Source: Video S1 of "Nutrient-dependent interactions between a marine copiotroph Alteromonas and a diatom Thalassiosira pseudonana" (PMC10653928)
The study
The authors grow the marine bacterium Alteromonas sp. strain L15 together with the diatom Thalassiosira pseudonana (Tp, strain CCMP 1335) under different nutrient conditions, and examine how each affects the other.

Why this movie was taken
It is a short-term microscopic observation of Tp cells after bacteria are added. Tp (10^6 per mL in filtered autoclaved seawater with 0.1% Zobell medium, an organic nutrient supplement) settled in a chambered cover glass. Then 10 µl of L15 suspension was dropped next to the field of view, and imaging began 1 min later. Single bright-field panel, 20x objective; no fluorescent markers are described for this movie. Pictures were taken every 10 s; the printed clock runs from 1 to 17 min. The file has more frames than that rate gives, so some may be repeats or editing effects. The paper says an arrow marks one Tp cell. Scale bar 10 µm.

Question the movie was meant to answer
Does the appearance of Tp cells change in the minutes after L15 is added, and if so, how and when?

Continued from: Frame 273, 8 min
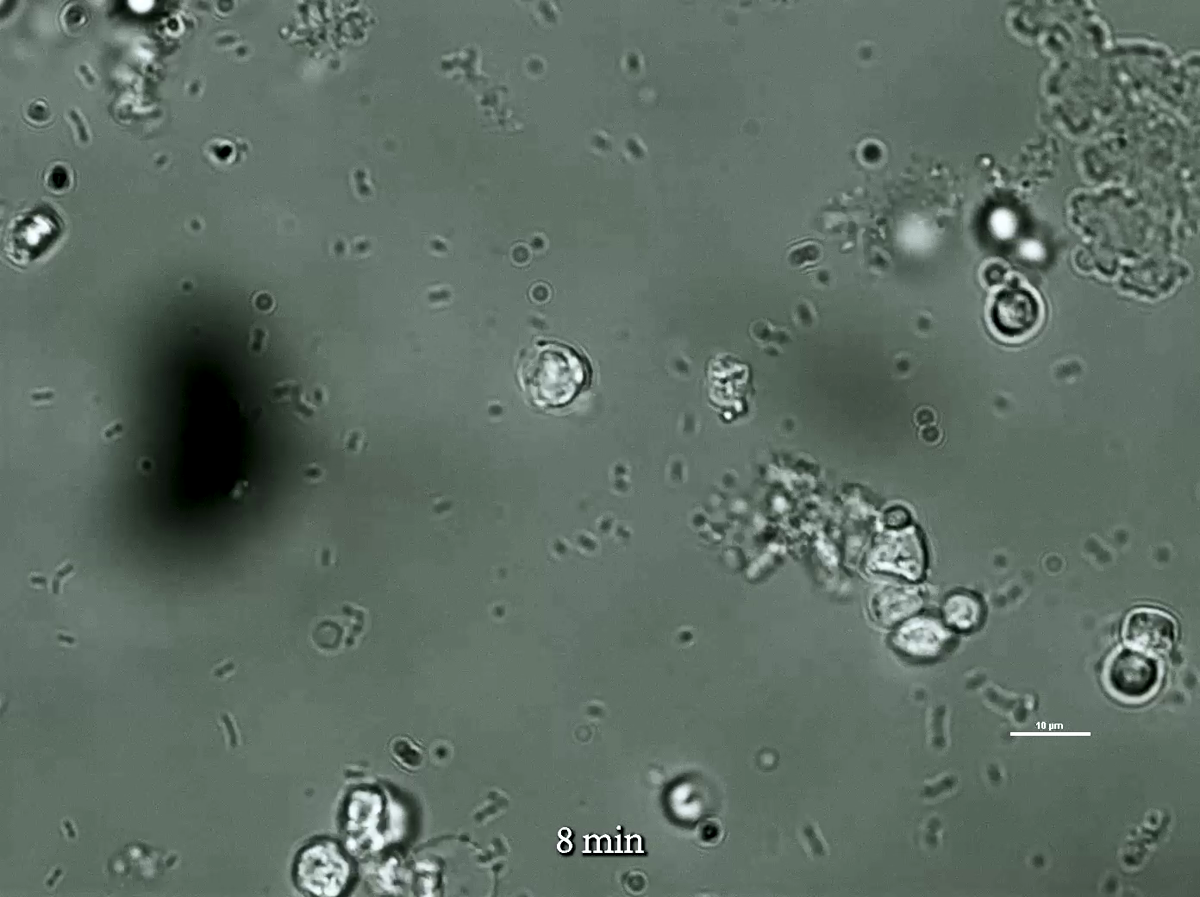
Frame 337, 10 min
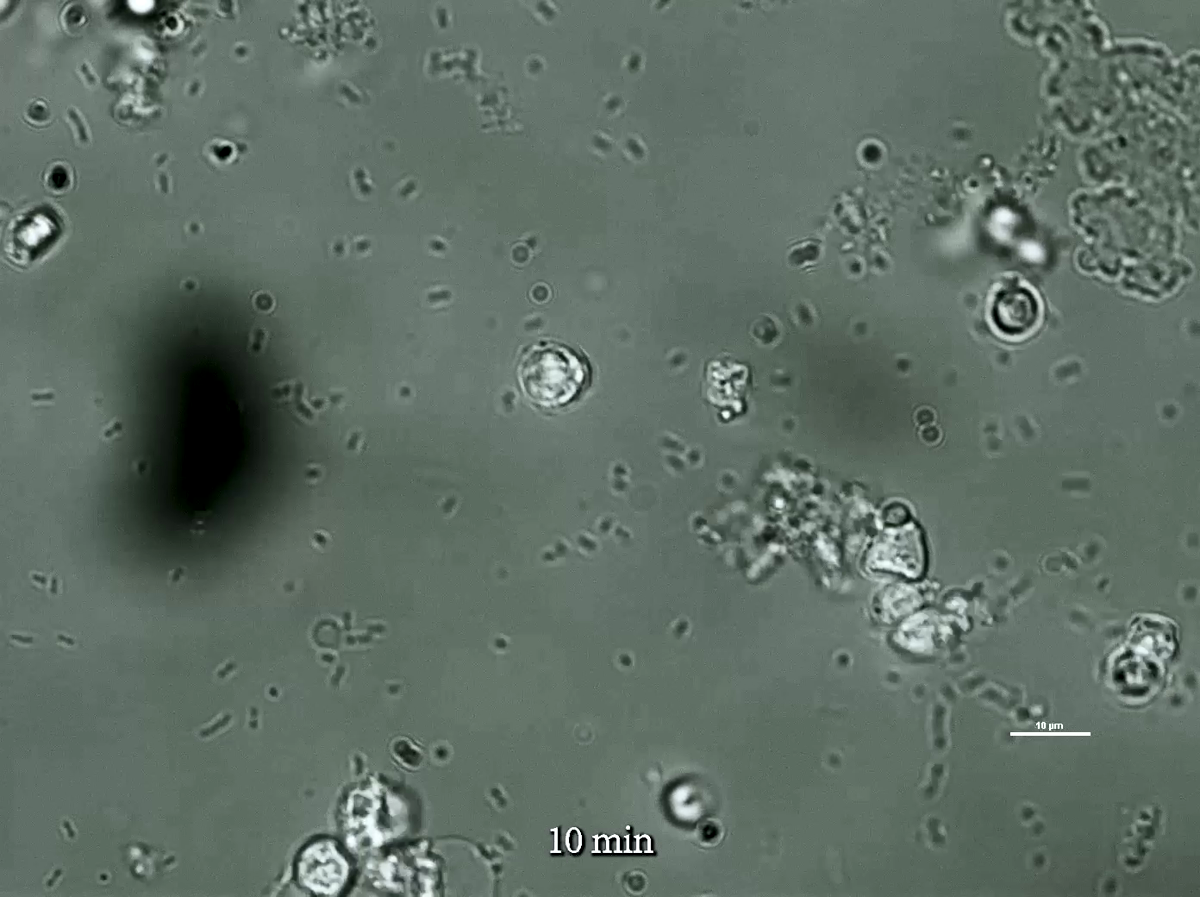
Damage has now spread to several separate diatoms, again partly in synchrony. In a single picture late in the interval, the round cell at the outer edge of the cluster beside the aggregate loses its smooth dark rim, the lens-shaped cell pressed against it opens on that side into granular material, and the lower cell of the pair near the scale bar, about 20 µm away, loses its bright halo. These cells have probably burst or lost their membranes. The boxy partner in the pair had begun earlier, with its contents rearranging before 9 min and then turning coarse. In the bottom cluster, the upper cell's bright internal column breaks into granules from about 9 min, while its left neighbour stays sharp. The small round body displaced from the haloed cell fades away by 10 min.

The marked cell's centre looks brighter again, so its dulling was not steady degradation, and the angular cell keeps its outline. Bacteria are becoming more numerous in the open water. They do not mass on the bursting cells, but a few bodies now stay beside the haloed cell. That pattern favours a diffusible factor without ruling out contact, and with no bacteria-free field shown here, handling or illumination stress remains possible.

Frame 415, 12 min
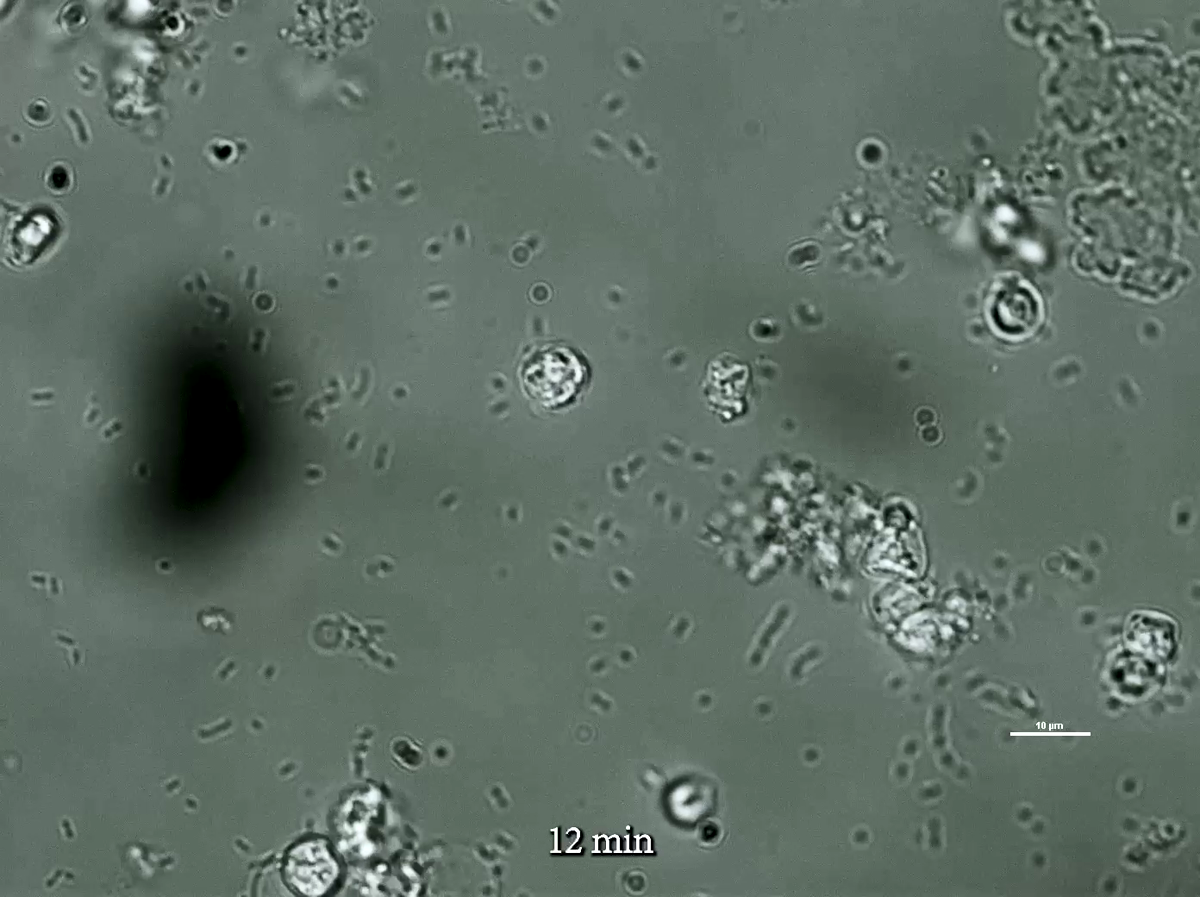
Damage reaches two more diatoms that had kept their shape. Early in the interval the upper cell of the bottom cluster loses the dark rim and bright half that remained, leaving a granular remnant, so its protoplast has probably collapsed or spilled. Just before 11 min the angular diatom beside the aggregate follows in a single picture: the dark band along its outer side vanishes and its already granular interior breaks into coarse bright pieces. Its silica outline is still recognizable, so membrane failure in place is likely, with no visible burst. The apparent resistance of this cell was a matter of timing.

The marked cell is changing again too, its bright central mass becoming a patchwork of granules and dark gaps within a similar outline. As this happens, around 11 min, small bright bodies appear one after another at its lower edge and are gone within about a minute. They may be droplets leaving the cell, or rods slightly out of focus. The haloed cell keeps its rim, and the asymmetry in its interior deepens only slightly.

Rods have become more common, and one now lies just above the marked cell. They do not mass on the newly altered cells, so a diffusible factor remains plausible, though unproven.

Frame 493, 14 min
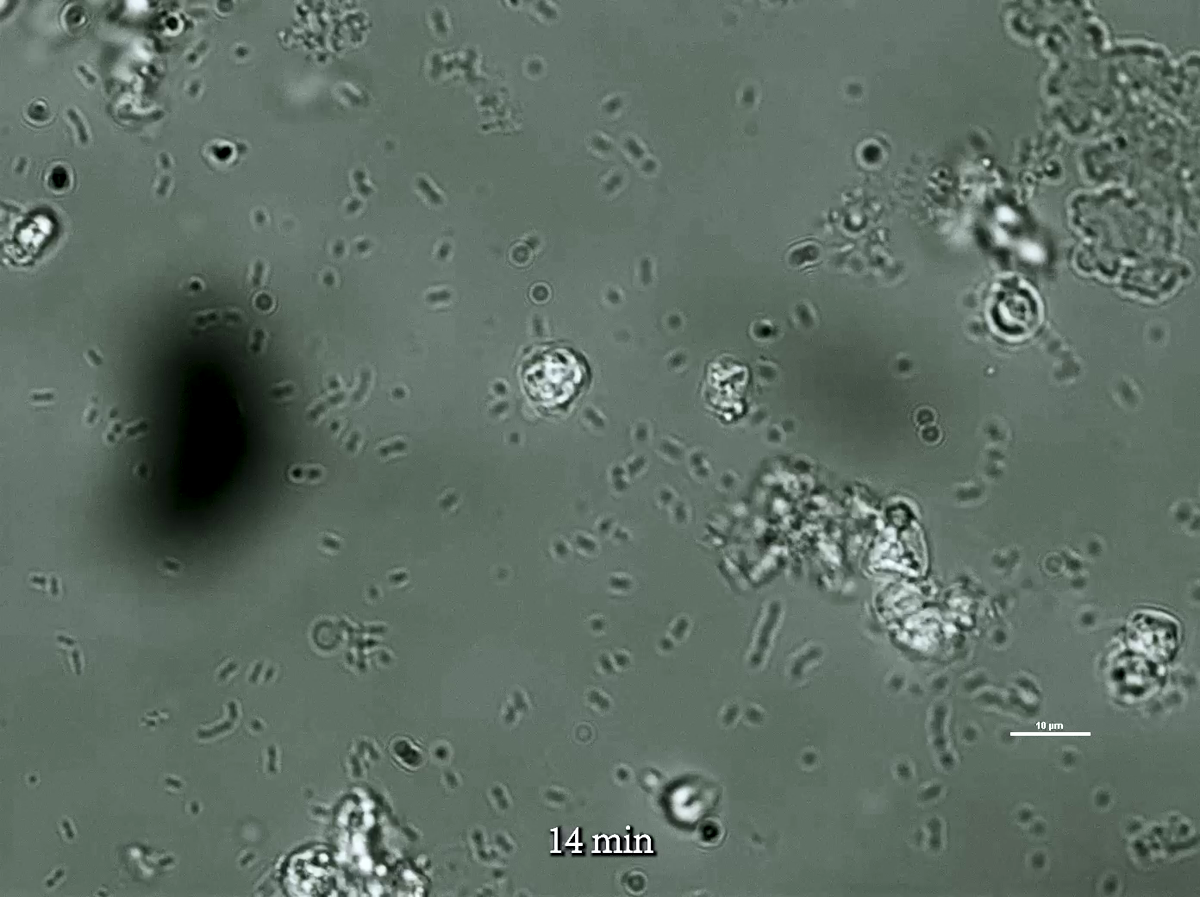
The last clearly round diatom in the bottom cluster has now failed. It keeps a smooth rim and finely granular contents until about 13 min, then within two or three pictures becomes a ragged, coarsely granular mass that does not recover. After minutes of apparent stability, this suggests a threshold event: membrane failure, with the protoplast collapsing or spilling as the silica parts separate or shift. The cluster also sinks partly out of view, so its full extent cannot be judged. The thin outline of the nearly empty cell there vanishes early in the interval. At about 13 min the bright central mass of the small diatom at the far edge, beyond the out-of-focus body, also splits into several pieces, so the response reaches across the field.

The haloed cell keeps its round rim while its bright interior becomes more lopsided, which favours protoplast rearrangement over a passing rotation. The marked and angular cells stay disorganized within recognizable frustules. A dark body touching the marked cell's lower edge moves away as a free rod, a contact that did not last.

Late in the interval, a short row of rods appears beside the haloed cell, after its interior had begun to change. They could be attracted by leaking organics or just be settling. No rods visibly crowd the newly collapsed cell.

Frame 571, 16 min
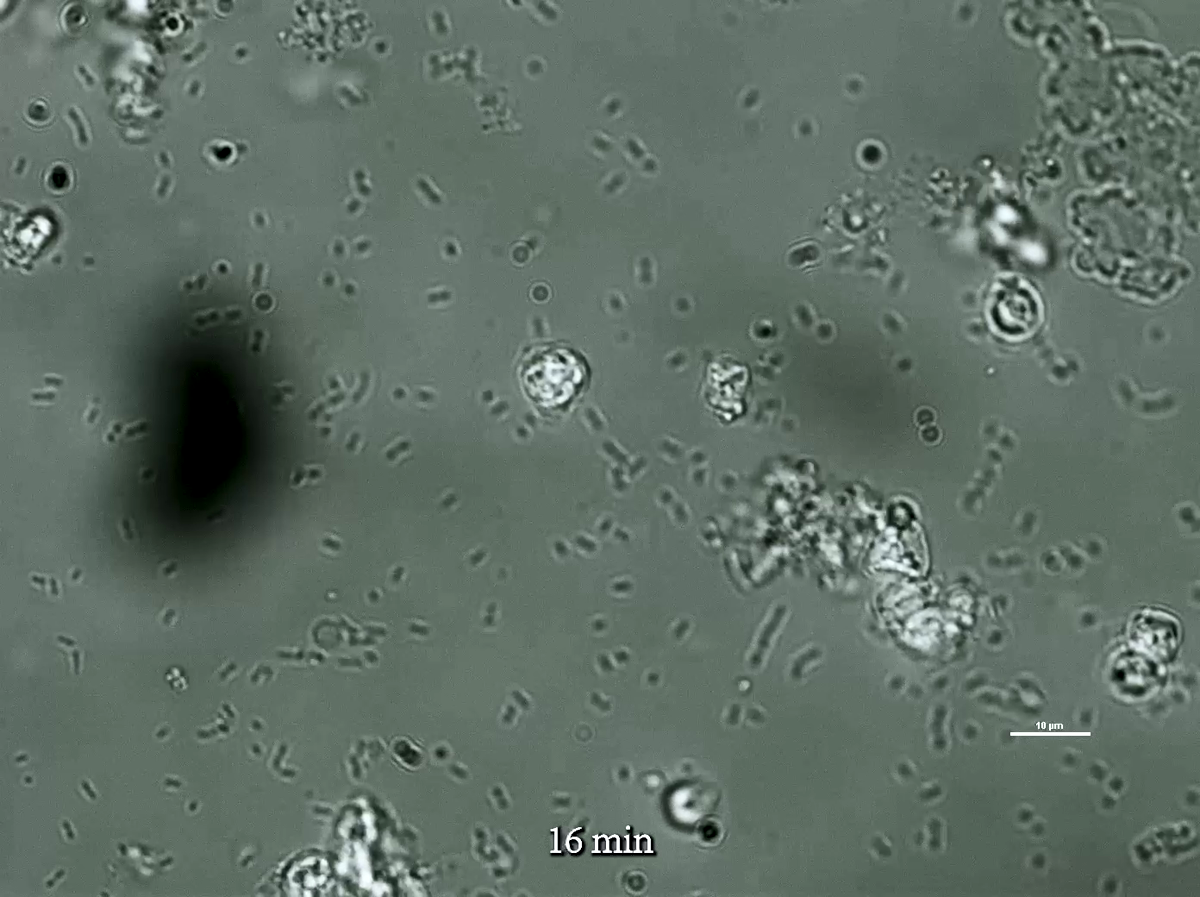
The damaged diatoms have mostly settled into their altered states, and no new burst occurs between 14 and 16 min. The marked cell's protoplast stays a patchwork of granules inside a recognizable frustule, and the angular cell, the ruptured neighbour and the small diatom at the far edge change little. The silica evidently holds the shape of a cell whose interior is disorganized. The haloed cell keeps its rim and lopsided interior, which makes passing rotation less likely.

The bacteria are what changes. Rods keep increasing in the focal plane, and several small bodies, probably rods, gather beside the ruptured neighbour and persist on the side away from the marked cell. Bodies also remain on two sides of the haloed cell, although the row there shifts and thins for a time. The increase next to these damaged cells is somewhat larger than in the open water, so settling alone explains it less well, and leaking organics may be attracting or retaining the bacteria. Because the gathering follows the neighbour's rupture by minutes, it looks more like a consequence than a cause. In another *Alteromonas* co-culture with this diatom, the bacteria clustered around debris only after the cells had died, though over days [PMC13059764].

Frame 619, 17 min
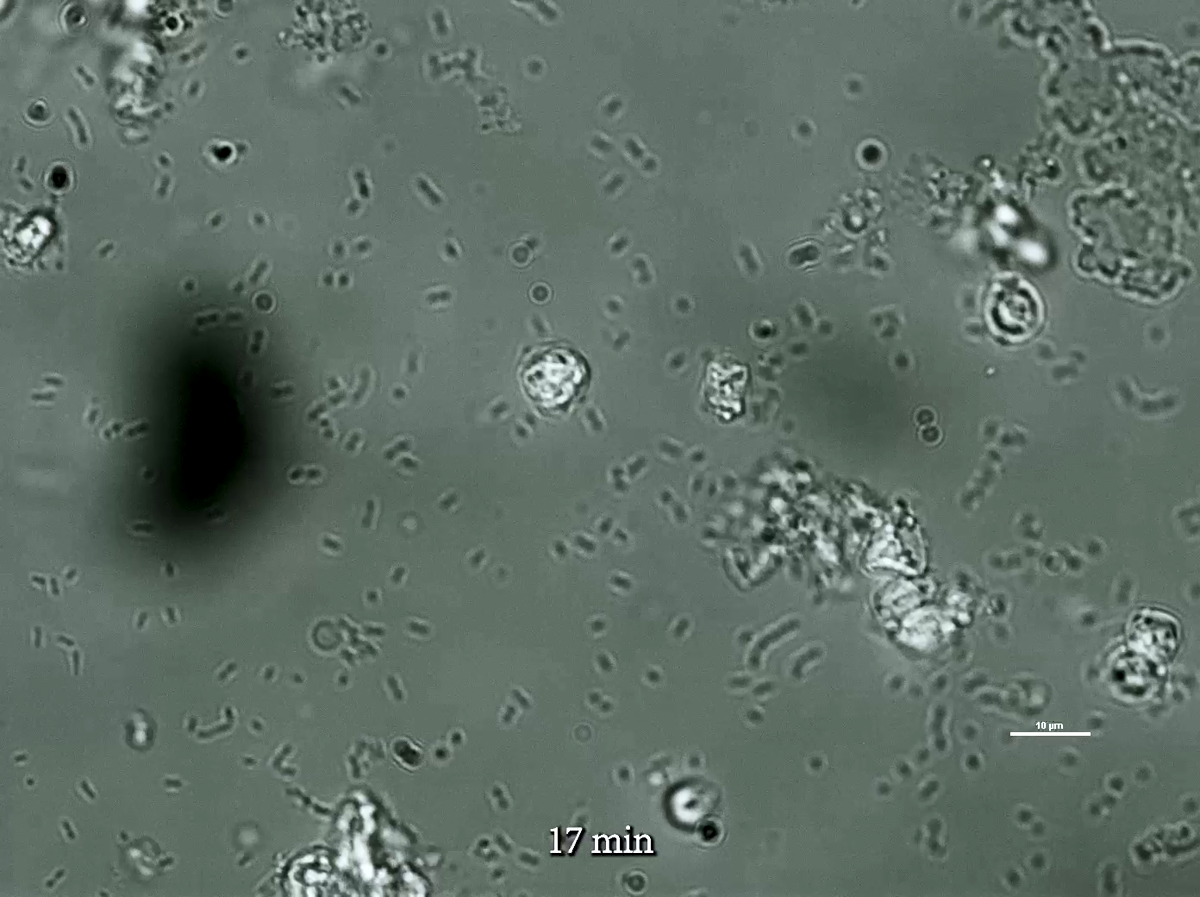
The angular diatom beside the aggregate has lost more of its integrity. Just after 16 min, a dark-rimmed round body about 3 µm across at its tip disappears between two pictures, leaving small dark and bright remnants, while the lower wall keeps its shape. The aggregate and cluster shift together by about 0.4 µm in the same interval, so the body may have been a membrane-bound bleb or vacuole that burst, or it may have been dislodged by whatever moved the cluster. Disorganization can thus be followed by further breakdown minutes later. The altered outline of the burst cell next to it could come from this shift.

Small bodies, probably rods, now lie along much of the ruptured neighbour's edge, more than a minute earlier, and others persist at the angular cell's tip and beside the burst cell. Bacteria are therefore gathering modestly at leaking cells, though some bodies may be debris. The marked, ruptured and haloed cells themselves barely change. Overall, Tp appearance changed within minutes: gradual fading in the marked cell from the first minutes, a first abrupt change in an isolated cell near 6 min, and widespread failure from 8 min. Crowding came mostly afterwards, which leaves a diffusible factor plausible, but proving it needs controls without bacteria and with cell-free filtrate.

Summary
*Alteromonas* L15 shares the water with *T. pseudonana*, whose protoplasts sit inside rigid silica frustules. At 1 min, rods the size of L15 are already present, and most diatoms have sharp outlines and refractile contents, although one looks nearly empty. From the first minutes the marked diatom's dark internal bodies, perhaps plastids, fade gradually inside an unchanged outline, while a few bacteria-sized bodies settle on its edge. The first abrupt change comes near 6 min, when an isolated round cell loses its uniform bright centre and part of its rim. As the clock reaches 8 min, three cells change in the same picture: the marked cell turns granular, its smaller neighbour extrudes granules, and the haloed cell rearranges. Just before 10 min, cells in two groups lose rims or halos together. The angular diatom fails just before 11 min, the last clearly round cell in the bottom cluster at about 13 min. At 17 min most visible diatoms look disorganized or ragged, and rods are about 2.5 times as numerous in the focal plane. Sudden protoplast failure, probably involving membrane damage, fits best. Silica often preserves the outline of a cell whose interior has been disrupted.

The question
Yes, Tp appearance changes within minutes. Between 1 and 6 min the change is a slow fading in the marked cell, and most other diatoms look intact. The 8 and 10 min frames show abrupt granularity, extrusion and lost halos in separate cells, and the 12 to 17 min frames show further collapse. The movie therefore answers whether, how and when appearance changed for this field. It only partly supports L15 as the cause, because no bacteria-free field is included. The companion Video S3 has such a control: diatoms without L15 largely keep their internal fluorescence pattern for 60 min, while a cell with L15 loses it, though only one small group is shown for each. Bright field suggests lysis but cannot prove death. A diffusible factor fits the synchrony and the limited early crowding. In another *Alteromonas* strain, cell-free exudate alone stopped this diatom growing [PMC13059764], although a different bacterium kills it only as whole cells that attach [PMC4763246]. Contacts were seen here before damage, so both routes remain open.

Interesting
1. Diatoms fail abruptly, in bursts of several cells within 10 s at about 8 and 10 min, yet other cells wait until 13 min. The shared moments suggest a common trigger such as a threshold concentration or a disturbance of the fluid, and the delays suggest differences in frustule, membrane, cell-cycle stage or health. The timing is clear; its cause is unknown. Synchronized cultures, a bacteria-free field and time-lapse with a membrane-impermeant DNA dye would test it.

2. In the marked cell the interior loses its dark bodies minutes before it turns granular in one step, with pale material then appearing outside the edge. Internal disorganization may precede leakage, with moderate confidence, since tilt or focus could contribute to the slow phase. Chlorophyll autofluorescence, a permeability dye and focal stacks would order these events.

3. Rods increase in the focal plane mainly after about 7 min, and rather more beside the ruptured and haloed cells than in open water. Real-time Video S2 shows swimming rods and, by 10 min in another field, dense clusters on damaged diatoms. Division alone cannot supply such an increase so fast, so arrival and settling are likelier, perhaps with attraction to leaking organics. Tracking labelled L15 with and without diatoms, alongside a non-motile mutant, would separate these.

